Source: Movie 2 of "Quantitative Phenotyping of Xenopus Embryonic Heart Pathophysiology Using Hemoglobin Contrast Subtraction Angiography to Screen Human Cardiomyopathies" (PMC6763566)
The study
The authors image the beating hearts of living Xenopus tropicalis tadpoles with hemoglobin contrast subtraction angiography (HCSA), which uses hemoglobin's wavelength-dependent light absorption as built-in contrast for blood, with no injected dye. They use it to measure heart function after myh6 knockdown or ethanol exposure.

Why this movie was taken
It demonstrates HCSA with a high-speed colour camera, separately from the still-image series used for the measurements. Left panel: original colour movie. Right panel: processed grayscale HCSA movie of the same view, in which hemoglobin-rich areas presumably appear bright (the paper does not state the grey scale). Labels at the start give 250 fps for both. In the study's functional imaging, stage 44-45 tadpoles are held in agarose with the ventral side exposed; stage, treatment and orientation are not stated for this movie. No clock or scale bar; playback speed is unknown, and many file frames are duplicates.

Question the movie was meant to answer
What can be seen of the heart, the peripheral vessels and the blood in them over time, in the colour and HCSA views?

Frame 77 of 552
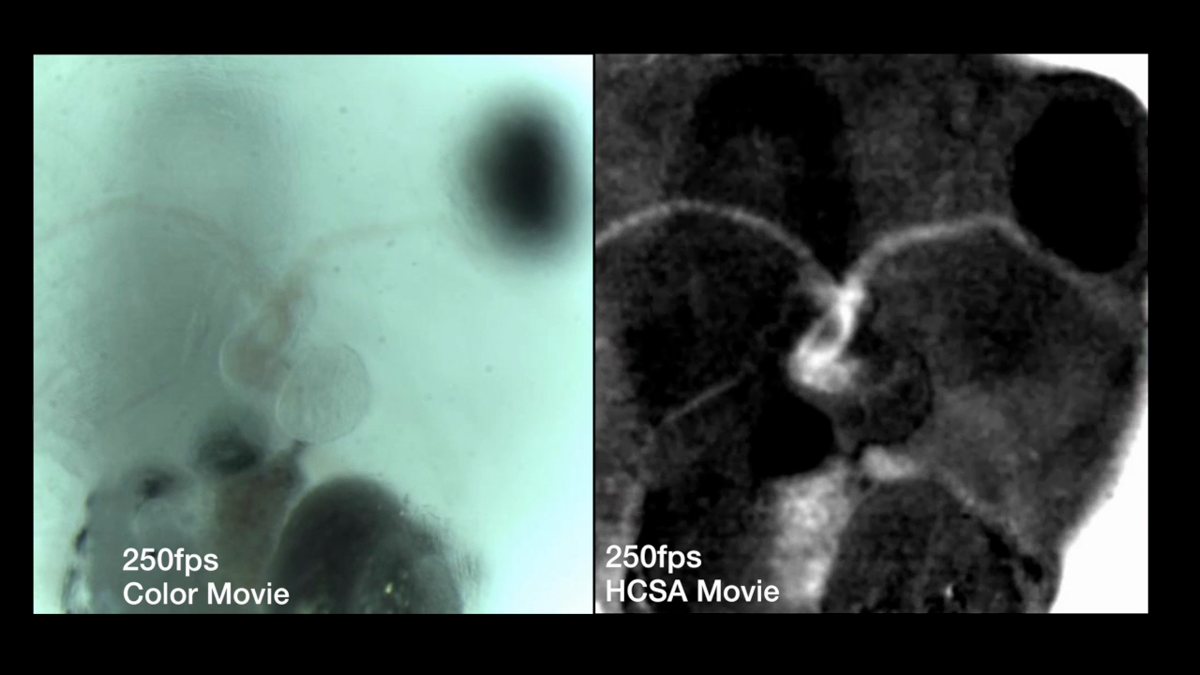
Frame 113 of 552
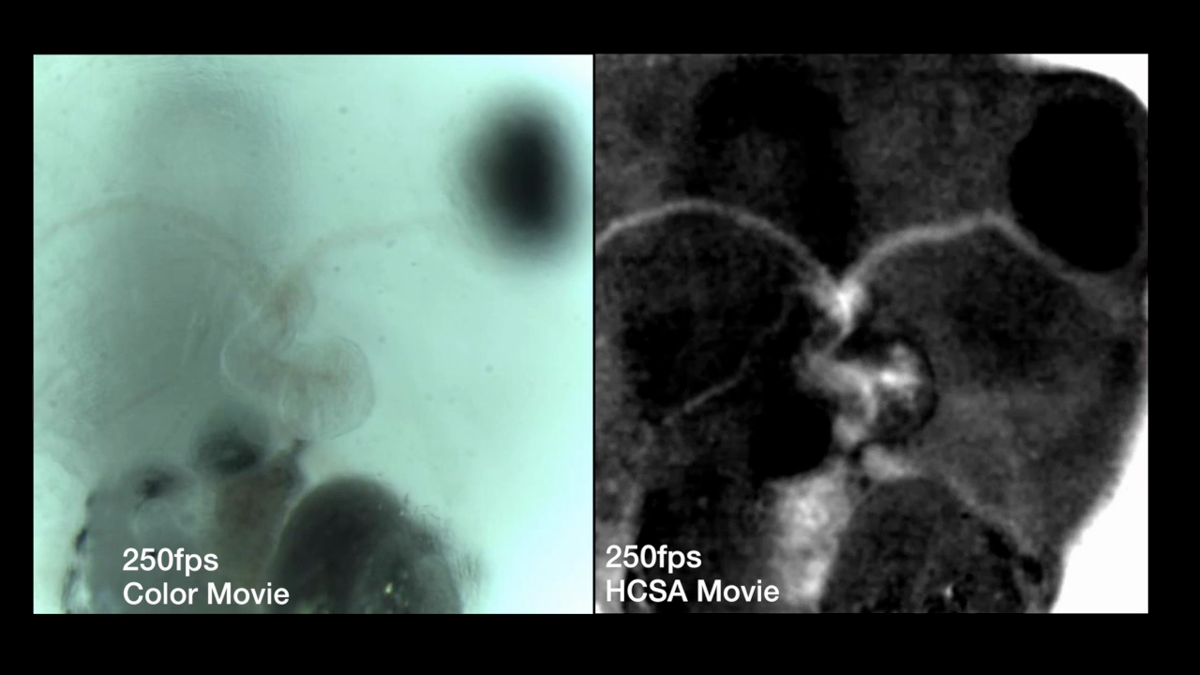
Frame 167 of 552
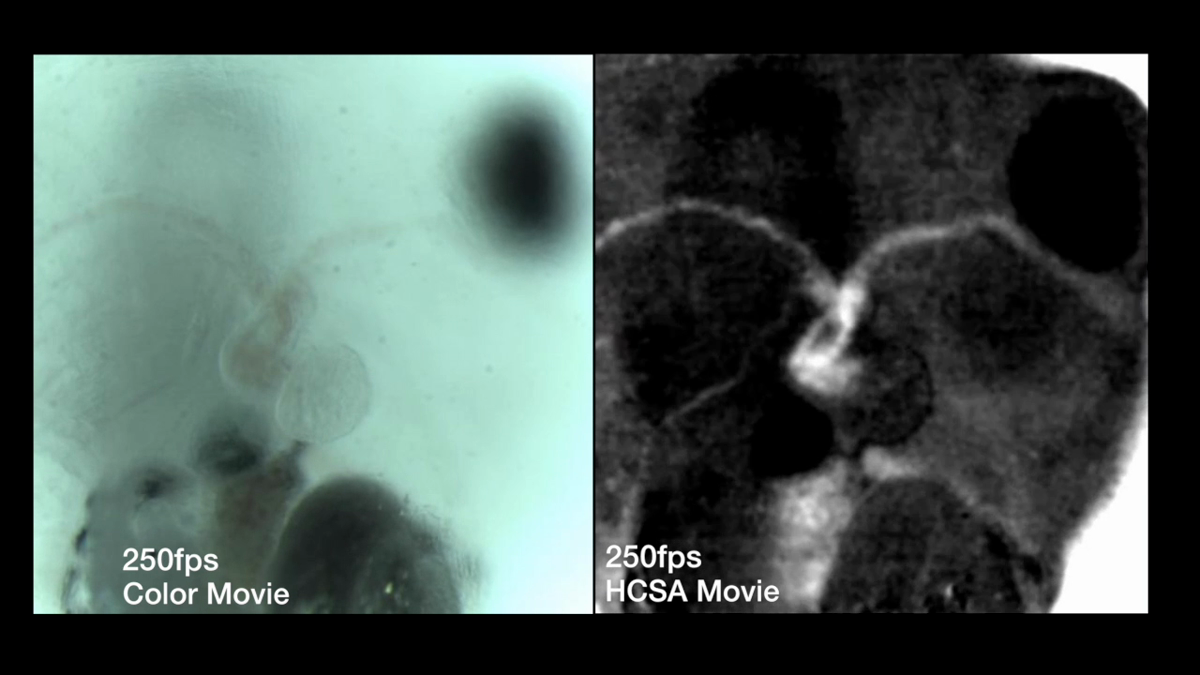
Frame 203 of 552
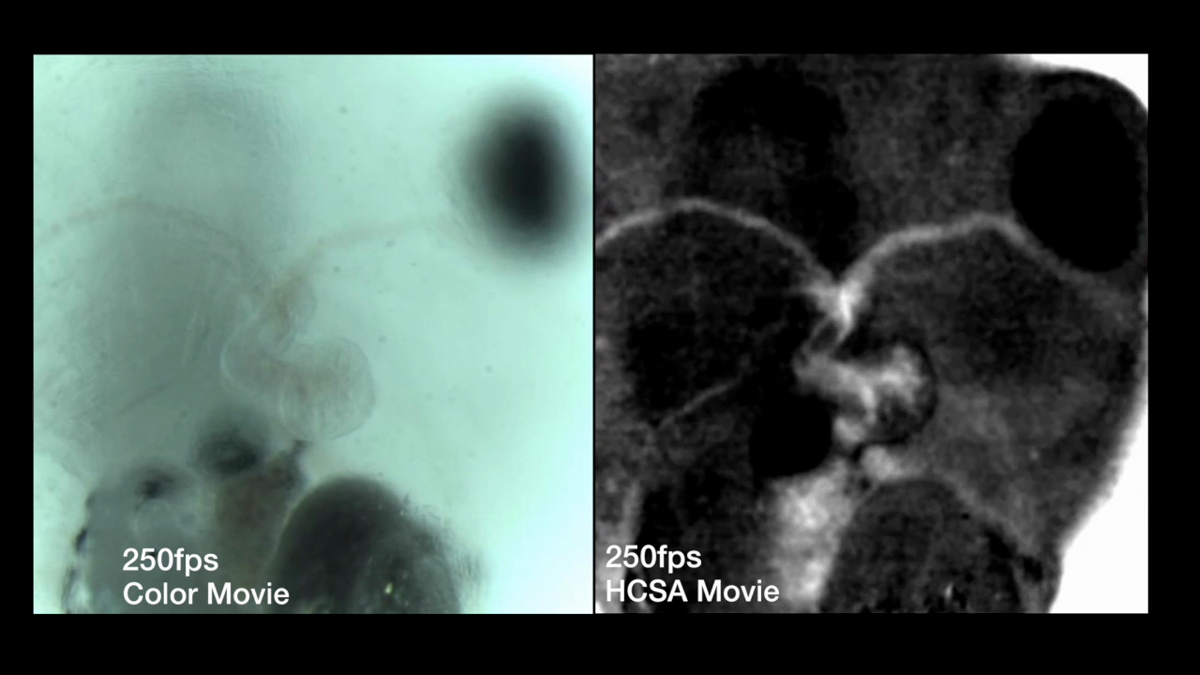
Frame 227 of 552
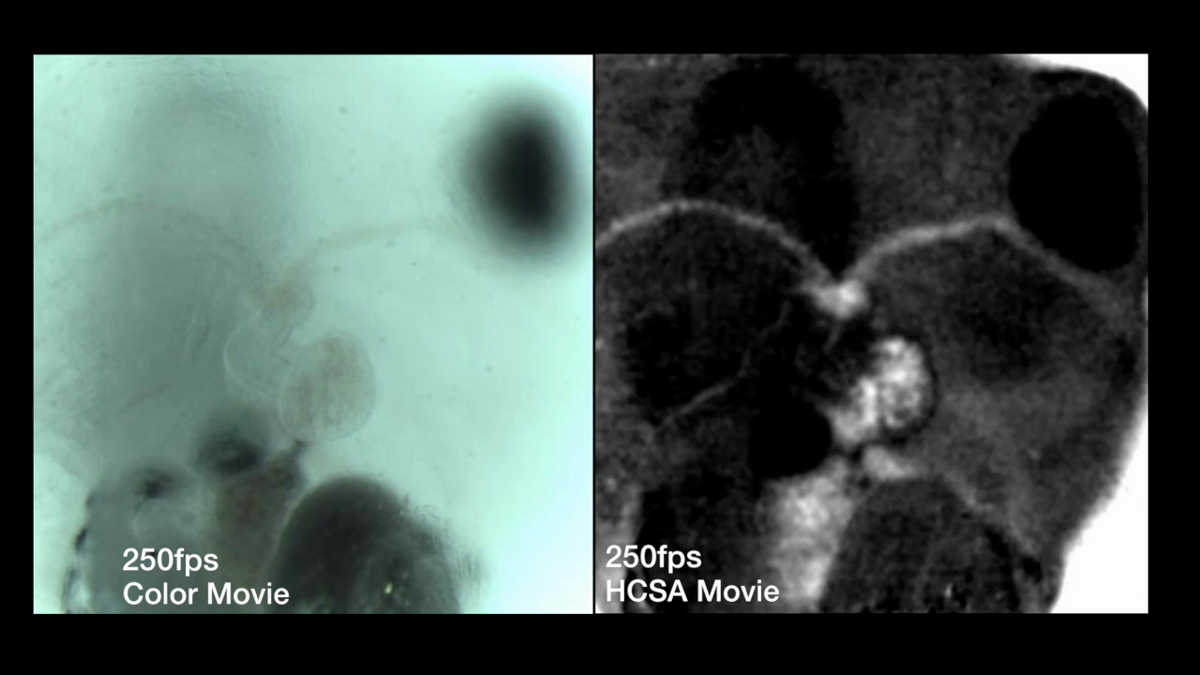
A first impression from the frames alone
The outer-bend path of the outflow tract fills before the inner path, so the two ejection streams are staggered in time. Frames: the outflow tract is nearly clear before ejection. Frame 142 shows a faint detached oval at the outer bend that does not reach the arterial junction. Frame 503, at nearly the same phase of a later beat, shows only a thin outer-bend thread reaching the junction. By 507 an inner strand has joined it and the two form a loop round a dark core; 236, 241, 329 and 331 show the same loop thickening. The notes treat the core as a static divider, but the order of filling is extra information. Knowledge: the Xenopus spiral valve splits the outflow stream in systole. Inference: one of the two channels beside the valve probably opens earlier or meets lower resistance, which could bias which atrium's blood goes to which arches. Overlapping depths or a thicker blood path at the bend could mimic the order.

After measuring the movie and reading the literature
Heart's outer outflow strand lights before inner
In one beating tadpole heart, blood in the outflow tube appears along the outer curve about two to three movie frames before it appears along the inner side, on six of six beats; whether these are two separate streams is not settled.

The tests that would settle the biology could not be run: there is no 3D view, no labelling of each atrium's blood and no valve image. What can be said is about order in a projection of one animal.

When the ventricle contracts, blood appears in the outflow tract as a loop around a dim core. The first reader thought the outer side appears first. In six of six beats it does. The mid-outer strand leads the inner strand by 2.55 frames (2.16-2.92), stable across four thresholds, and raw green absorption gives the same order in six of six. The lag is 2.8% of the cycle, or about 10 ms if the 250 fps label holds for file frames; no duplicates were detected. The strands start equally dark and the inner becomes brighter, so path thickness should favour the inner. Frames 142 and 503 are successive stages of one sequence.

The lead is narrower than 'the outer path fills first'. At half-maximum the bend precedes the inner strand in only five of six beats in HCSA and four of six in green, and the proximal bend goes on filling after the inner strand has half filled. The lead concerns first appearance and the mid-outer strand.

Are these two streams? Once filled, texture moves toward the arteries in both strands in six of six beats, with both arches as positive controls; background and shuffled controls show none. That argues against sustained backflow down the inner side. But the first frames of inner filling were not testable, and the inner strand's end beside the bend fills last, which a simple channel fed from the ventricle would not predict. An earlier motion onset in the outer strand is not independent evidence, since the inner strand has no texture until it fills.

I lean to two forward paths beside a divider, probably the spiral valve (about 50%), over one helical or overlapping lumen (about 38%). Resistance, atrial origin and arch destination are untested.

In the paper's dye movie the order has the same sign in six of six measurable ejections, of seven examined. The lag there is a larger share of the beat, the match of structures is inferred, and an early-darkening stretch of the lower inner ring was not explained.

The source paper's text and all three figures do not mention this. The nearest opened paper images two channels beside the spiral valve in adult Xenopus, without onset order in the passages read. What remains new is a small, repeatable onset order in one tadpole, awaiting 3D imaging.

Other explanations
1. One helical lumen or overlapping depths, the inner strand being a later stretch of the same path (about 38%). For: the inner strand's bend end fills last; in the dye movie the front goes bend, outer, top, inner in the two ejections mapped. Against: inner texture runs from bend side to junction (6 of 6), which excludes a flat over-the-top path after +3 frames but not a helix. The lower inner side of the dye ring darkens early (frames 365-367 and 447-449); I took this as an overlapping chamber but did not test it, and it could instead be early inner filling.

2. Brief backfilling of the inner strand from the junction (about 6%). For: middle and distal inner parts light before the bend end. Against: forward texture 6 of 6, but only from +3 frames; the first frames of filling were not testable.

3. Thickness, threshold or display clipping (about 3%). Against: similar baselines, brighter inner plateau, lag stable from +15 to +45. For: half-maximum order at the bend is inconsistent, so thresholds do matter there.

4. Wall motion or colour-edge artefact (about 2%). For: the wall moves, and inner-distal green absorption dips before onset. Against: moving texture survives beat-average removal (5 beats).

5. Duplicate or spliced frames (about 1%): none detected.

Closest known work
Nearest, opened: PMC13570341, adult anaesthetised Xenopus laevis, microbubble ultrasound at 23-30 frames/s. Same: two flow channels beside the spiral valve; right-side bubbles pass one channel, left-side bubbles both. Different: adult, tracer routing, frame interval longer than this lag. What is left as new: an onset order of whole blood in two projected strands in one X. tropicalis tadpole (6 of 6 beats), with no channel identified. The passages I read give no onset order; I did not read the whole paper.

PMC9604109 (opened): spiral fold partly divides the outflow tract into cavum pulmo-cutaneum and cavum aorticum; anatomy, no timing. PMC5715680 (opened): review; passages found give no ejection timing. PMC13260624 (opened): no match for spiral, valve or septum. PMC2613651 (opened): abstract-level text only.

From memory, a lead only: the classical Bruecke/Sabatier idea of sequential filling of frog arches. De Graaf 1957 and Morris 1974 are cited but could not be opened and may report such timing.

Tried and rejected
Thickness or threshold artefact as the cause of the mid-strand lag: not supported, though half-maximum order at the bend is inconsistent. Duplicate frames: none detected. Retrograde inner filling: suggested by a check, not supported after +3 frames, untested before. Emptying order: no clear difference. Motion onset as an independent check: withdrawn, because the inner strand holds no texture before it fills. Timing relative to arch flow: withdrawn; the arch motion estimate is noisy before ejection. Junction arrival: not measurable, the region stays bright (191 to 223). One run failed for memory and was redone. Literature searches by title and abstract returned mostly unrelated clinical papers.

